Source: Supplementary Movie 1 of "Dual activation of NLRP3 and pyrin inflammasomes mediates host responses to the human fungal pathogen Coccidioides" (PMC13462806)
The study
The authors expose mouse macrophages and neutrophils to different forms of the fungus Coccidioides (arthroconidia, which are the inhaled spores of about 3–5 µm; spherules; endospores) and examine fungal sensing, inflammasome signalling, cell death and fungal development.

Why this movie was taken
It is part of the first description of macrophages meeting live arthroconidia (LA). Wild-type mouse bone marrow-derived macrophages were filmed in a live-cell imager (Incucyte SX5) with propidium iodide (1 µg/mL) in the medium, a dye that enters cells whose membrane has lost integrity; it is shown in red over a grey image of the cells. Five panels, left to right: uninfected, then LA at MOI (spores added per macrophage) 0.5, 1, 2 and 5. The printed clock runs from 00:00:00 to 20:00:00 (hours). The legend says one image every 2 h, but the file has only 7 frames, so the interval between frames is uncertain; use the clock. Scale bar 200 µm in each panel.

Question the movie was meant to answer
Does macrophage viability change over 20 h with live arthroconidia, and does this depend on the dose?

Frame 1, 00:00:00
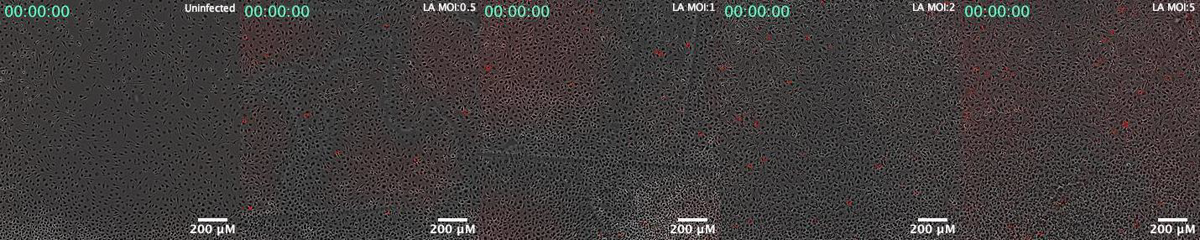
The subject is a dish of mouse bone marrow-derived macrophages, phagocytes that take up particles and decide whether to kill them, raise an alarm or die. In earlier work with Coccidioides spherules, macrophages sensed wall β-glucan through Dectin-1, and TLR2 was also implicated (PMC10971205); the arthroconidium's outer wall layer may hide such ligands. Engulfed spores may be destroyed, or survive and convert into spherules over days. Sensing can also activate inflammasomes, and gasdermin D pores can then open the macrophage membrane. Propidium iodide reports that loss of integrity: intact cells exclude it, while in leaky cells it binds nucleic acid and fluoresces. It marks lytic death by any route, so it cannot by itself identify pyroptosis. Raising the spore dose tests whether death scales with fungal burden.

At time zero the macrophages form nearly continuous layers in all five conditions, though the uninfected layer is sparser, with roughly a quarter to a third fewer cells per field. Almost all macrophages exclude the dye. Scattered propidium-positive spots appear in the infected wells (about 15 to 30 per field) and hardly any in the uninfected one; they are probably cells already damaged by culture or handling, since infection has barely begun. The broad haze ignores cell outlines, so it is background rather than death. Spores are too small to resolve here, so uptake cannot be judged.

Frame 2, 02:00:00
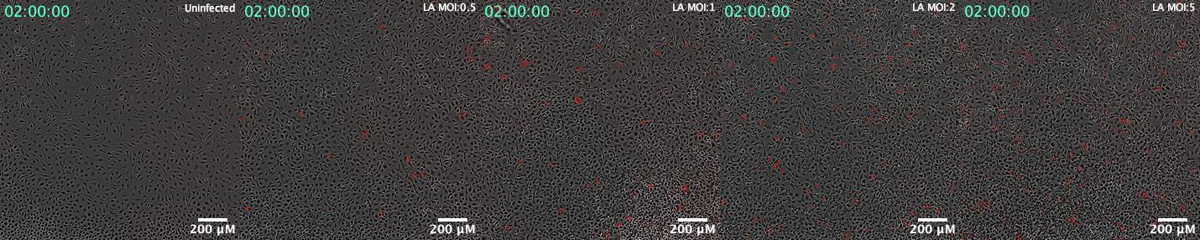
Over the first two hours most macrophages remain viable, but lytic death already rises faster where more spores were added. Discrete propidium-positive cells stay near 15 per field at MOI 0.5 and more than double at the three higher doses, to about 40, 60 and 70; the uninfected well still shows one or two. MOI 2, which had little haze at the start, also rises almost threefold, so unmasking of hidden signals cannot explain the whole gain. In the close-up at least two earlier dead cells keep their dye while new positive cells appear among intact neighbours, and the layers stay continuous in every well.

Two hours is long enough for macrophages to contact and engulf spores, but neither step is resolved here. In unprimed macrophages generally, NF-κB must first raise NLRP3 and pro-IL-1β, which takes hours, so these early deaths are probably fragile cells, direct injury by spores or a few early responders rather than a coordinated inflammasome response. Dead spores that bind the dye would also add signal in proportion to dose. The haze has largely gone without loss of the layer, which supports reading it as background.

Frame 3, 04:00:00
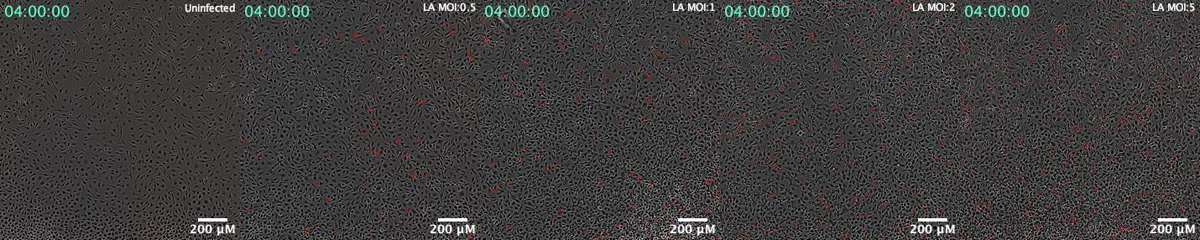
Lytic death keeps rising in every infected well as single macrophages lose membrane integrity beside intact neighbours. MOI 0.5 now joins in: its discrete positive cells increase about threefold, to roughly 50 per field, while the higher doses rise by about 40 to 70%, to some 70, 85 and 100. Most earlier signals persist, about four in five, so the rise is mainly new leakage added to retained corpses. Across the border between the MOI 0.5 and 1 wells, at least two earlier signals are gone, so visible signal can undercount cumulative death. Lost corpses may have detached, faded or been cleared by neighbours (efferocytosis), though no engulfment is resolved.

Uninfected macrophages still almost all exclude the dye, so the excess points to exposure to spores, although infected wells already had more positive cells at the start. MOI 0.5 still has the fewest positive cells and MOI 5 the most, but adjacent doses are close, and many MOI 5 signals are small and dim. Most macrophages evidently tolerate four hours with spores; priming could be under way, but propidium cannot report it.

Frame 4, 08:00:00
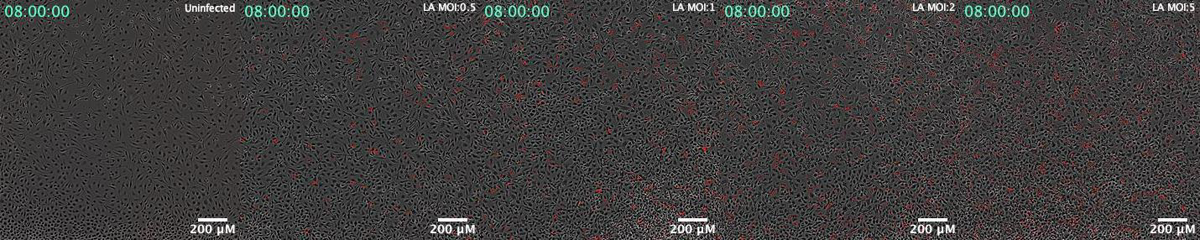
Between four and eight hours macrophage death makes its clearest rise, and it is not confined to the top dose. The propidium-stained area about doubles at MOI 1, 2 and 5 but grows only by about a quarter at MOI 0.5, which now lies clearly below the others. Discrete positive cells reach about 70, 115, 135 and 125 per field from the lowest to the highest dose, roughly 6 to 11% of visible cells. MOI 5 has the largest stained area but no more discrete positive cells than MOI 2. Around nine in ten earlier signals persist, and dozens of cells are newly positive in the MOI 1 and 2 wells, so retained corpses and fresh leakage both contribute. Per hour, the gain at MOI 1 and 2 resembles that between two and four hours, so death has continued rather than sped up.

Most macrophages still exclude the dye and the layers remain continuous. Uninfected cells stay almost entirely negative, which argues against dye exposure or imaging alone as the cause. Eight hours is enough for NF-κB-driven priming, so inflammasome activation in a minority is now plausible, but stress from a heavy spore load could look the same. Spherule rupture is an unlikely cause, since spherules normally take days to mature.

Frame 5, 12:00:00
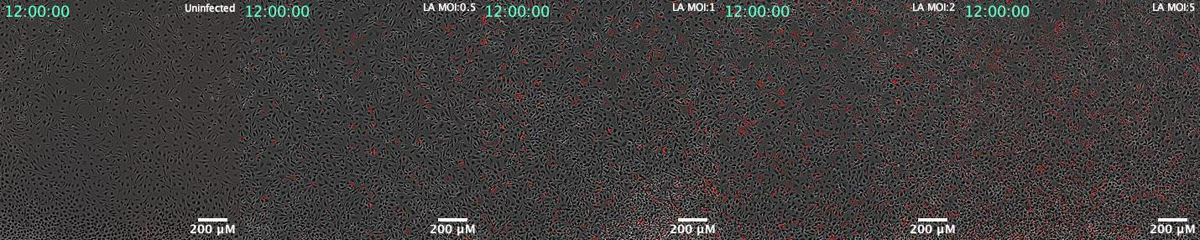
Macrophage death goes on asynchronously but adds fewer new positive cells than between four and eight hours. MOI 0.5 has levelled off. The stained area grows by about a fifth at MOI 1, a third at MOI 2 and nearly a half at MOI 5, yet discrete positive cells rise only to about 135, 160 and 135 per field in those wells. The extra signal at MOI 5 is therefore mostly dim and crowded, either many weakly stained cells or stain spreading from damaged ones. About nine in ten cells that were leaky at eight hours still hold propidium in place, some dimmer, and weakly stained ones brighten, so the increase combines fresh leakage with deeper staining.

If spores settled randomly at MOI 5, nearly every macrophage would meet at least one, yet most still exclude the dye in a continuous layer. Contact alone therefore probably does not kill. Uptake may be limiting: with an avirulent Coccidioides mutant, only about a tenth of mouse macrophages engulfed arthroconidia (PMC10971205). Spore load, wall exposure or cell state may also decide who dies. In other systems, strong NLRP3 triggers such as nigericin can lyse most primed macrophages within an hour or two. Nothing that synchronous appears here, although inflammasome activation in a minority remains possible. Uninfected cells stay almost entirely negative, so culture time alone does not explain the gain.

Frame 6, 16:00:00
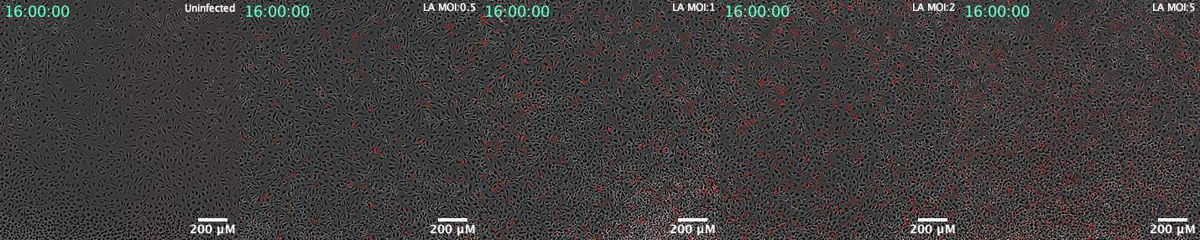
Lytic death is now approaching a plateau, with slow turnover beneath the total. Discrete positive cells are unchanged at MOI 0.5, near 80 per field, and rise by only about a tenth or less at the higher doses. The doses separate in part: MOI 0.5 stays clearly below MOI 1, MOI 2 is probably above MOI 1, and uninfected macrophages remain almost entirely negative. MOI 5 has the largest stained area, which grows most where its layer is densest, but the added stain is dim and its discrete positive cells, about 145, do not exceed the roughly 175 at MOI 2. At MOI 2 about nine in ten signals from twelve hours persist, roughly a dozen cells are newly positive, more weakly stained ones brighten, and a few earlier signals fade.

Fading may mean that DNA degrades or is lost from corpses, or that neighbours clear them. Delayed leakage in single cells would also suit secondary necrosis, in which uncleared apoptotic cells eventually lose membrane integrity, so late signals need not mean gasdermin pores. Spores may be swelling and exposing more wall sugar by now, but this is unresolved. Most macrophages still exclude the dye in continuous layers.

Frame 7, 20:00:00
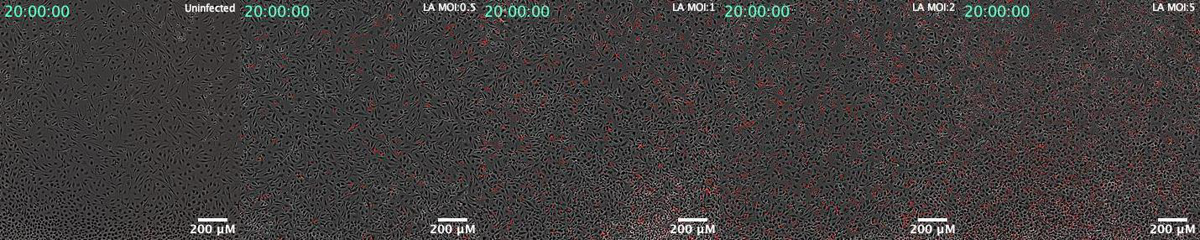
By twenty hours lytic death has reached a plateau: the number of propidium-positive macrophages and the stained area hardly change from sixteen hours at any dose, and the strongest signals dim slightly. About five in six leaky cells hold their signal, while small numbers newly stain and others fade, so turnover continues without a late wave of lysis. Discrete positive cells stand near 80 per field at MOI 0.5 and 150 to 170 at MOI 1, 2 and 5, roughly 7% and 12 to 14% of visible cells. Dim, merged staining at MOI 5 means its true share could be higher. Most macrophages in every well still exclude the dye, and the uninfected layer is almost entirely negative.

Live arthroconidia therefore seem to cause partial death that rises with dose from MOI 0.5 to 1 and is less clearly graded above that. In other work with mouse macrophages, arthroconidia at MOI 1 caused significant release of a lysis marker by day 1, but at MOI 0.1 not until day 2 (PMC13251436). Wall masking, limited uptake or weak inflammasome activation could explain the survivors, but survival does not show that they are silent, because other macrophage systems can release IL-1β without lysis (PMC10117957). Nor does it show that the spores were killed: no hyphal mats or large mature spherules are evident, but small, converting spores would be missed.

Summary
Macrophages engulf and sense fungal spores; in other work, β-glucan sensing and inflammasome activation can end in membrane rupture, which propidium reports without identifying the route. At 0 h all five layers are nearly continuous and almost wholly viable, with scattered positive spots mainly in the infected wells. By 2 h positive cells have more than doubled at MOI 1, 2 and 5 but not at MOI 0.5, which follows by 4 h. The clearest rise comes between 4 and 8 h, when the stained area about doubles at MOI 1, 2 and 5. MOI 0.5 then levels off near 80 positive cells per field; the higher doses gain more slowly to 16 h and level off at about 150 to 170 by 20 h. Most leaky cells, about 80 to 90% per interval, hold their dye in place, while a few fade, probably through DNA loss, detachment or clearance, so visible signal can undercount total death. No synchronous wave of lysis appears, and the layers remain continuous. Most macrophages still exclude the dye at 20 h, and uninfected cells almost all do. Uptake, inflammasome activation and spore conversion are not visible.

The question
The movie largely answers this. Viability falls with live arthroconidia while uninfected cells stay almost entirely negative. Dose dependence is supported best at the bottom: MOI 0.5 stays clearly below MOI 1 from 8 h, and MOI 2 is probably slightly above MOI 1. MOI 5 has the largest stained area (about 27% of the field at 20 h, against 19, 14 and 5% at MOI 2, 1 and 0.5), but much of its excess is dim and diffuse, and its discrete positive cells do not exceed those at MOI 2. The response may saturate, or crowded dim cells may be undercounted. In other work, lysis by arthroconidia also came earlier at MOI 1 than at 0.1 (PMC13251436). One field per dose, a sparser uninfected layer, unequal starting signal, the early haze and compressed images limit the comparison. Confirmation needs replicate wells, with positive cells counted per total macrophages, and a full-lysis control.

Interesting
First, stain at MOI 5 covers more of the area where its layer is densest (about 37% against 21 to 25% elsewhere at 20 h), and the dense patch at MOI 1 is also more stained than the rest of its well. Discrete positive cells at MOI 5 increase there only about as much as cell number, so this may be crowding rather than a higher risk per cell, and MOI 0.5 and 2 show no such link. Dense uninfected patches stay negative. Spores may settle there, or dying cells may affect neighbours. Confidence is moderate for the pattern, low for the cause; labelled spores and controlled plating density would test it.

Second, a small minority of propidium signals fade while most persist, perhaps because neighbours clear corpses or DNA degrades. I am fairly sure of the fading, not its cause. Tracking labelled nuclei with and without blocked efferocytosis could separate these.

Third, positive spots are present at 0 h almost only in infected wells, and by 2 h they already increase with dose, before any spherule could mature. Some could be dead arthroconidia binding the dye, which would mimic dose-dependent death, although handling damage or rapid direct injury is also possible. Confidence is low. Spores imaged alone with propidium, and a macrophage-specific nuclear label, would test it.

